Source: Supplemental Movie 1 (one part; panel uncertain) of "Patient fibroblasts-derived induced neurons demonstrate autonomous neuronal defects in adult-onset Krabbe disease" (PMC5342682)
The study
The authors convert human skin fibroblasts from healthy controls and two patients (KD1, KD2), who carry compound heterozygous mutations in the lysosomal enzyme gene GALC, directly into neurons by PTBP1 knockdown, and examine their organelles and neurites.

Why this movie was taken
It is part of live imaging of a control and the two patient lines. Cells were transfected with Mito-GFP (mitochondria) and incubated with Lysotracker-Red (lysosomes). This file is a single panel showing only a red signal, labelled W=594, which is most likely the Lysotracker-Red channel; no green signal is seen in the frames supplied. The file does not say whether the cell is control, KD1 or KD2. DeltaVision fluorescence microscope, one frame every 3 s for 3 min (61 frames), with a clock printed in the frames. Scale bar 15 µm.

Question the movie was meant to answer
How are the labelled organelles shaped and distributed in the live cell, and do they move over 3 min?

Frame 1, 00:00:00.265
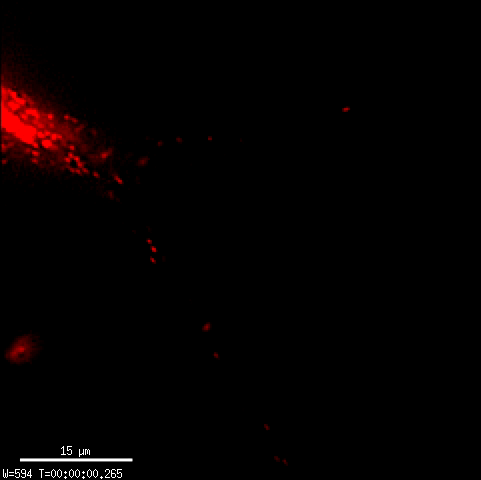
The cell is an induced neuron, converted from a skin fibroblast by PTBP1 knockdown, and the signal most likely reports its acidic organelles: Lysotracker is a weak base that gets protonated and trapped where the V-ATPase has pumped in protons, so it marks late endosomes and lysosomes whether or not their enzymes work. In neurons generally, dynein carries these organelles along microtubules toward the soma, where degradation is concentrated, and kinesins carry some outward. GALC normally digests galactosylceramide and psychosine inside them; its loss could change lysosome number, size or transport. This cell is probably the control, though the file does not say so: the matching Mito-GFP recording shows thread-like mitochondria, the pattern the authors describe for healthy cells.

At the start, the acidic compartment is heavily weighted toward the cell body, where lysosomes pack into a mass too bright to resolve and thin out into separate, mostly submicrometre puncta as the soma tapers. Several puncta encircle a small unlabelled space, perhaps a vacuole or lipid droplet, or just a chance arrangement. Beyond the taper, sparse puncta line up along two diverging paths. These are unlabelled here, but Mito-GFP in the same cell fills them with mitochondria, so they are two neurites. A separate hazy patch has no Mito-GFP and lies outside this cell's outline, so it is probably an untransfected neighbour or debris. One frame cannot tell which organelles are travelling and which are parked.

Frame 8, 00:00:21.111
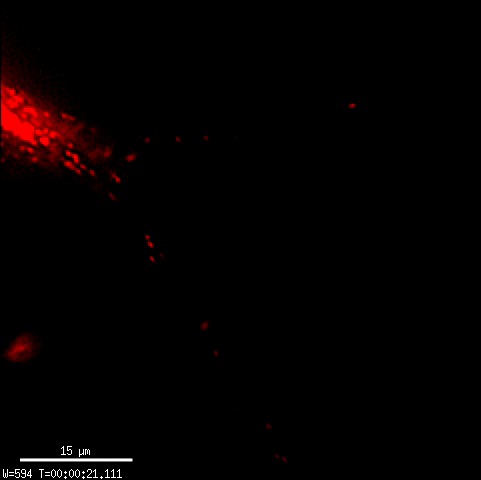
Acidic organelles, probably late endosomes and lysosomes, are trafficking in only a minority of cases; most stay near where they were. Along the upper neurite, the innermost punctum sits still for about 6 s, then creeps roughly 1.6 µm toward the soma, near 0.1 µm/s. A larger, hazier organelle at the fork between the neurites goes about as far the same way, while the second punctum outward hardly moves. That makes whole-cell drift an unlikely explanation, although local sliding of the process could contribute. Dynein pulling on microtubules would fit the inward direction, but the pace is slow: LAMP1-tagged organelles in mouse cortical axons average 1.5–2.4 µm/s while running (PMC9718525), so these may be short steps with pauses or drag. The most distant isolated punctum goes the other way, about 1 µm farther from the soma, perhaps kinesin-driven.

In the soma's taper, the puncta encircling the unlabelled space rearrange into two roughly parallel rows, favouring a loose cluster over a fixed rim around a vacuole or droplet. The perinuclear mass and the triplet on the lower neurite shift only slightly, probably parked or tethered.

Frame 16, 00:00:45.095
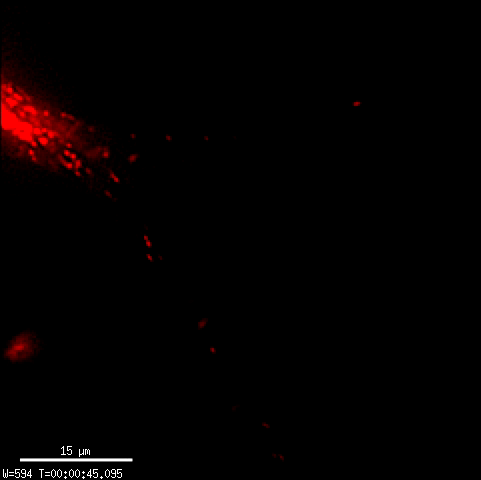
Lysosomal transport along the upper neurite now shows a stop-and-go pattern. The innermost punctum, which crept in earlier, and its outer neighbour, which had not moved, both barely advance from about 24 to 36 s, then step toward the soma one after the other: the outer covers roughly 0.9 µm by 42 s and stops, just before the inner jumps a little over 1 µm in 3 s (near 0.4 µm/s). The third stays put. This staggered timing argues against sliding of the whole process and fits short dynein-driven runs, making the earlier slow average look like pauses between runs. The hazy organelle at the fork turns back outward by about 0.9 µm, then starts returning, so it is not simply homing to the soma. The far isolated punctum gains about 0.5 µm outward by 30 s, then stalls.

On the lower neurite, two of the triplet briefly approach the third and return, perhaps a motor tug-of-war or an elastic tether. More distal puncta shift slightly somaward together, and the mitochondria in the same neurite shift about 0.2 µm with them, so movement of the process itself contributes there.

In the taper, puncta again encircle an unlabelled space, so a deformable vacuole or droplet remains possible.

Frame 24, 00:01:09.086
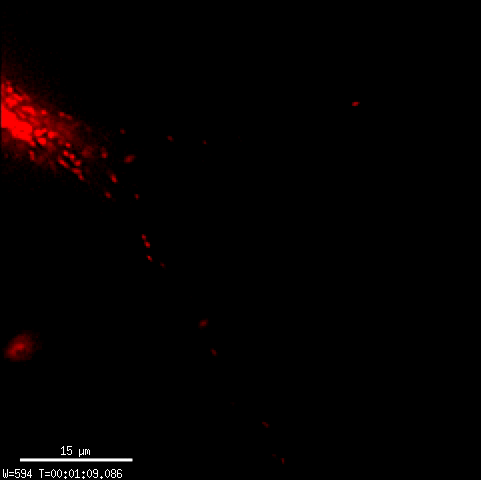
Directed lysosome runs now stand out against a mostly parked population, and they come as bursts. On the lower neurite, a faint punctum just somaward of the triplet creeps until about 54 s. It then runs roughly 3 µm toward the soma in two jumps: about 1 µm between 57 and 60 s, a stop of about 3 s, then about 2 µm between 63 and 66 s (near 0.7 µm/s), ending short of the taper. The triplet barely moves, so this is probably dynein-driven transport, not sliding of the process. Its brightening probably reflects entry into focus more than new acidification.

The innermost punctum on the upper neurite first slips back outward about 0.7 µm by 48 s and waits until about 60 s, then covers almost 2 µm somaward by 69 s while its neighbours stay put, extending the stop-and-go pattern. Beside the triplet, a dim punctum moves about 1 µm outward between 54 and 69 s, perhaps by kinesin, so traffic in this neurite goes both ways.

In the taper, the ring opens again into two rows along the cell's axis. Mitochondria in the same cell also run lengthwise on both sides of them, which fits alignment along microtubules but does not rule out a deformable vacuole or droplet.

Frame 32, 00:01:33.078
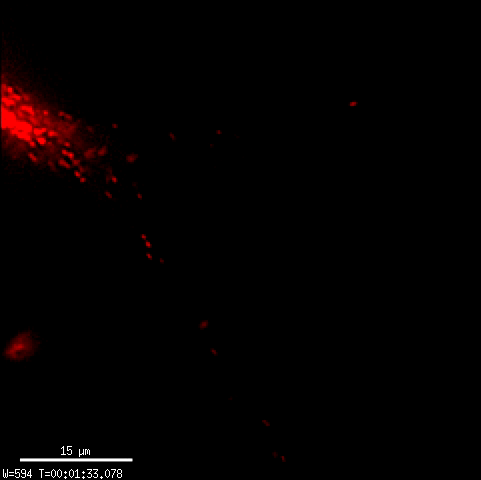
Lysosomes on the upper neurite move both ways, so this path is not a one-way return route to the soma. The innermost punctum finishes its run with about 1 µm more somaward travel by 72 s (near 0.3 µm/s), then parks from about 78 s. The third, still until 84 s, travels about 2 µm outward by 90 s and stops; it is caught midway at 87 s at similar brightness, so this is one organelle moving rather than a second entering focus. A kinesin run could explain it. A dimmer punctum that appears nearby at 93 s is a separate organelle.

Some organelles reverse: beside the triplet, the dim punctum that had gone outward returns about 0.8 µm after 84 s, and the far isolated one slips back slightly. Both probably carry dynein and kinesin together.

The punctum that ran along the lower neurite now waits just outside the taper, and the triplet barely moves, probably held by tethers or crowding. In the taper, the two rows persist with only small internal rearrangements.

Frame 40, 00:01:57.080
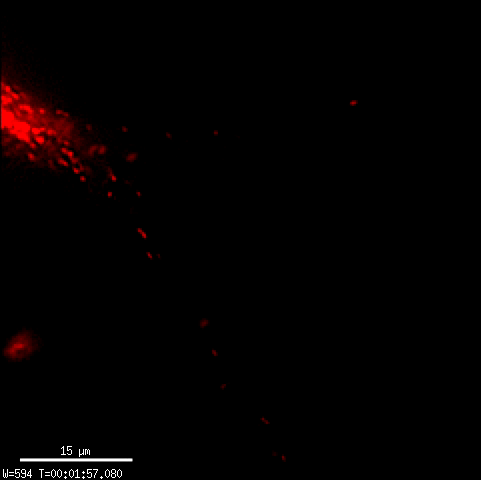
Parked lysosomes now prove releasable, and single organelles reverse direction. On the lower neurite, the two inner members of the triplet glide about 1 µm toward the soma from about 102 s, fastest between 108 and 114 s (near 0.2 µm/s) and still creeping at 117 s, while the outer one barely shifts. They draw closer but stay distinct, so any tether I proposed earlier must be local or temporary. Unequal movement within the group, with the neurite's mitochondria shifting hardly at all, favours motor transport, probably by dynein, over sliding of the whole process.

Farther out, a faint punctum travels almost 2 µm somaward while its neighbours stay nearly still. Its fairly steady progress, near 0.08 µm/s, could mean drag or many unresolved pauses.

On the upper neurite, the innermost punctum, which ran inward before, steps outward, slips back, then jumps about 1 µm outward between 105 and 108 s. The far isolated one also makes a small outward excursion and returns. Both would fit opposing motors on one organelle. In the taper, the two rows largely persist.

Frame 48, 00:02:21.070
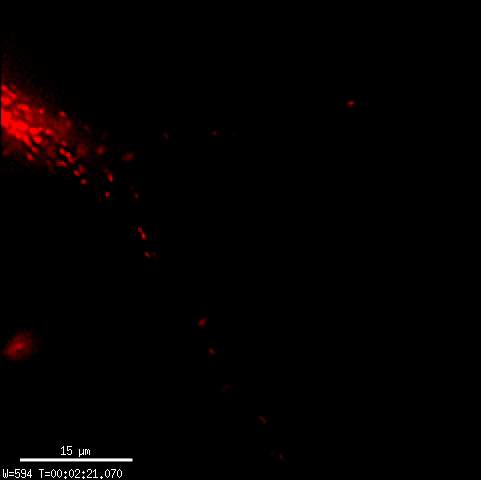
Most lysosomes are parked again, with reversals and short separations at the edge of the soma. On the upper neurite, the innermost punctum edges outward about 0.5 µm, then reverses near 129 s and covers roughly 1.5 µm somaward by 135 s. It fades as it goes and is lost, more likely leaving focus than losing acidity, so whether it enters the soma is unknown.

At the taper, the inner of two neighbouring hazy organelles drifts about 1.3 µm somaward while its partner stays, ruling out movement of the cytoplasm as one block and probably reflecting dynein. Two puncta along the taper's upper edge end as one spot, through overlap, defocus or fusion.

The dim punctum beside the triplet goes out about 1 µm and returns, probably under opposing motors. The triplet's inner pair glides on another 0.5 µm or so until about 126 s, closing to about 0.7 µm apart, then slips back outward and spreads again by 141 s. That recoil could come from an elastic tether or from opposing motors. Many puncta in both neurites share a roughly 0.3 µm shift, as do the mitochondria, so changes that small should not be read as transport.

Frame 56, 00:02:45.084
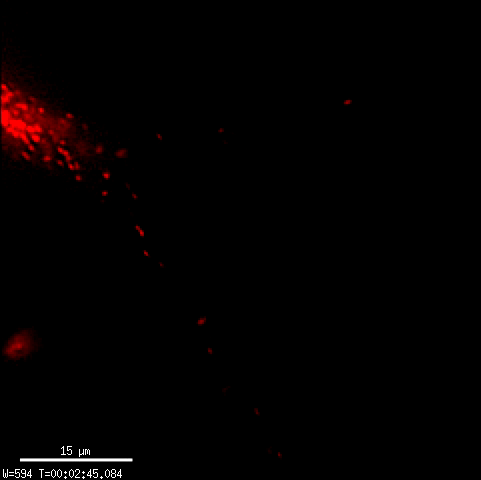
The lysosomes enter another burst of short moves in both directions, further evidence that parking is temporary. On the upper neurite, two puncta part after about 153 s: one goes roughly 0.8 µm toward the soma and the other as far outward. Opposite motion on one path argues for transport by motors over sliding of the process.

The dim punctum beside the triplet heads out about 1.5 µm, mostly between 150 and 162 s, and this time has not yet returned, probably because kinesin is prevailing. A more distal punctum moves about 1.3 µm somaward while its neighbours barely shift.

The large hazy organelle at the fork, nearly stationary since 141 s, jumps about 1 µm somaward between 162 and 165 s, while a punctum on the taper's upper edge steps about 0.9 µm outward by 150 s and parks. On the opposite edge, an elongated spot turns compact as its bright end moves about 0.6 µm somaward over its dimmer tail between 156 and 159 s, probably two overlapping organelles changing position; no fission is seen.

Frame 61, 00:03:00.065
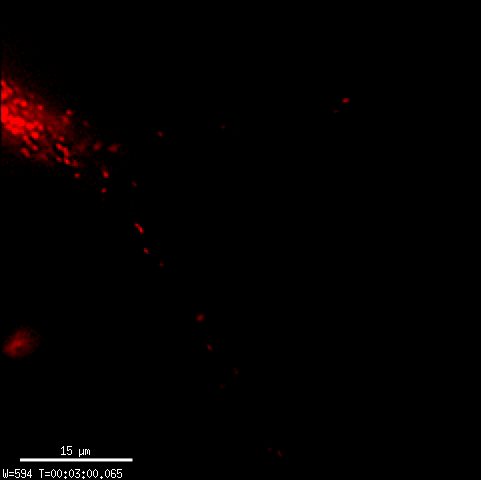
Lysosomes can evidently make fast, long-range runs in this cell, the clearest seen so far. On the upper neurite, a dim organelle passes a fainter parked one and travels about 15 µm outward in 15 s, at about 0.8–1.4 µm/s, to end just short of the far punctum. That speed and persistence fit kinesin on microtubules, and its curving route follows the neurite as Mito-GFP outlines it. If this neurite is dendrite-like, dynein could also drive outward runs, because dendritic microtubules have mixed polarity (PMC10035078).

Farther out on the lower neurite, a punctum travels about 6 µm somaward, near 0.5 µm/s until 174 s and slower after. It bypasses a stationary neighbour about 2.5 µm to one side. In the same cell's mitochondrial recording both lie within one process about 3 µm wide, the runner beside a thin mitochondrion at its edge, so separate tracks in one neurite explain this better than a branch. The dim punctum beside the triplet goes out another 1 µm, then returns after 174 s. The hazy organelle at the fork closes on its partner by about 1 µm, then parks.

Most outlying organelles end the three minutes near where they began, at nearly their starting brightness, while the dense somatic signal has fallen by about a third. Parts of the field that keep their brightness argue against uniform bleaching, but loss of out-of-focus signal, defocus or dye loss are all possible. One probable control cell cannot show what GALC loss does.

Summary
Acidic organelles, probably late endosomes and lysosomes retaining Lysotracker through V-ATPase acidification, stay concentrated in the soma of an induced neuron. A sparse population occupies two neurites, confirmed by Mito-GFP in the matching recording of the same cell, and most of these organelles are parked at any moment. A minority move in bursts: two step somaward in turn at 36–45 s, one runs about 3 µm somaward in two jumps at 57–66 s, and two members of a parked triplet glide inward from about 102 to 126 s, then recoil. Some reverse, probably because dynein and kinesin act on the same organelle. The clearest run comes late, when a dim organelle travels about 15 µm outward in 15 s, ending by 180 s. Another travels about 6 µm somaward over the same interval. Motors are inferred from direction, speed and unequal movement of neighbours; if these neurites are dendrite-like, mixed microtubule polarity (PMC10035078) makes direction a weak guide to which motor acts. A hazy patch outside the cell shifts by about 0.8 µm over three minutes and the upper neurite by about 1 µm or more, so small net displacements are not evidence of transport.

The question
The movie partly answers it. Organelle distribution is clear from 0 s to 180 s: a dense somatic population, fewer organelles in the taper, and isolated ones along two neurites. Shape is less certain. Most outlying organelles are compact spots, but the somatic mass is too crowded and bright to resolve, and elongated spots may be overlapping neighbours. Movement is clear: 45 s shows the early somaward steps, 69 s the lower-neurite run, 117 s the released triplet members, and 168–180 s the long outward run. The somatic signal falls by about a third while outlying puncta hold steady; Lysotracker alone cannot say whether this is dye loss, defocus or bleaching of out-of-focus signal. Lysotracker does not prove lysosomal identity or degradative activity. The cell is probably the control, judging by its thread-like mitochondria, so it offers a possible reference but no conclusion about GALC loss.

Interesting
Transport spans a range: creeping near 0.1 µm/s, short bursts at 0.3–0.7 µm/s, and one organelle sustaining about 1 µm/s. Different motors, cargo types or pauses hidden between frames could explain this; I am confident of the range, not its cause. Track LAMP1 and Rab7 together at faster frame rates, then deplete kinesin-1 or ARL8, which links lysosomes to kinesin and, through RUFY3, to dynein (PMC9452499).

Parking is local and reversible: the triplet releases two members unequally and they partly return, while the fast organelle passes a faint parked one. On the lower neurite a runner and a stationary organelle share one process about 3 µm wide, favouring separate tracks within it. Tethers or motor regulation could also contribute. I am confident of the behaviour, unsure of the mechanism. Image microtubules and ER alongside lysosomes and mitochondria, using EB3 to determine microtubule polarity.

Puncta in the taper alternate between a ring and two rows around an unlabelled space. Mitochondria run lengthwise on both sides of them, which fits organelles aligned along microtubules, but a small deformable vacuole or droplet is not excluded. Confidence is low, since processing can darken the surroundings of bright spots. Use unprocessed z-stacks with LAMP1, a neutral-lipid dye and a microtubule label.

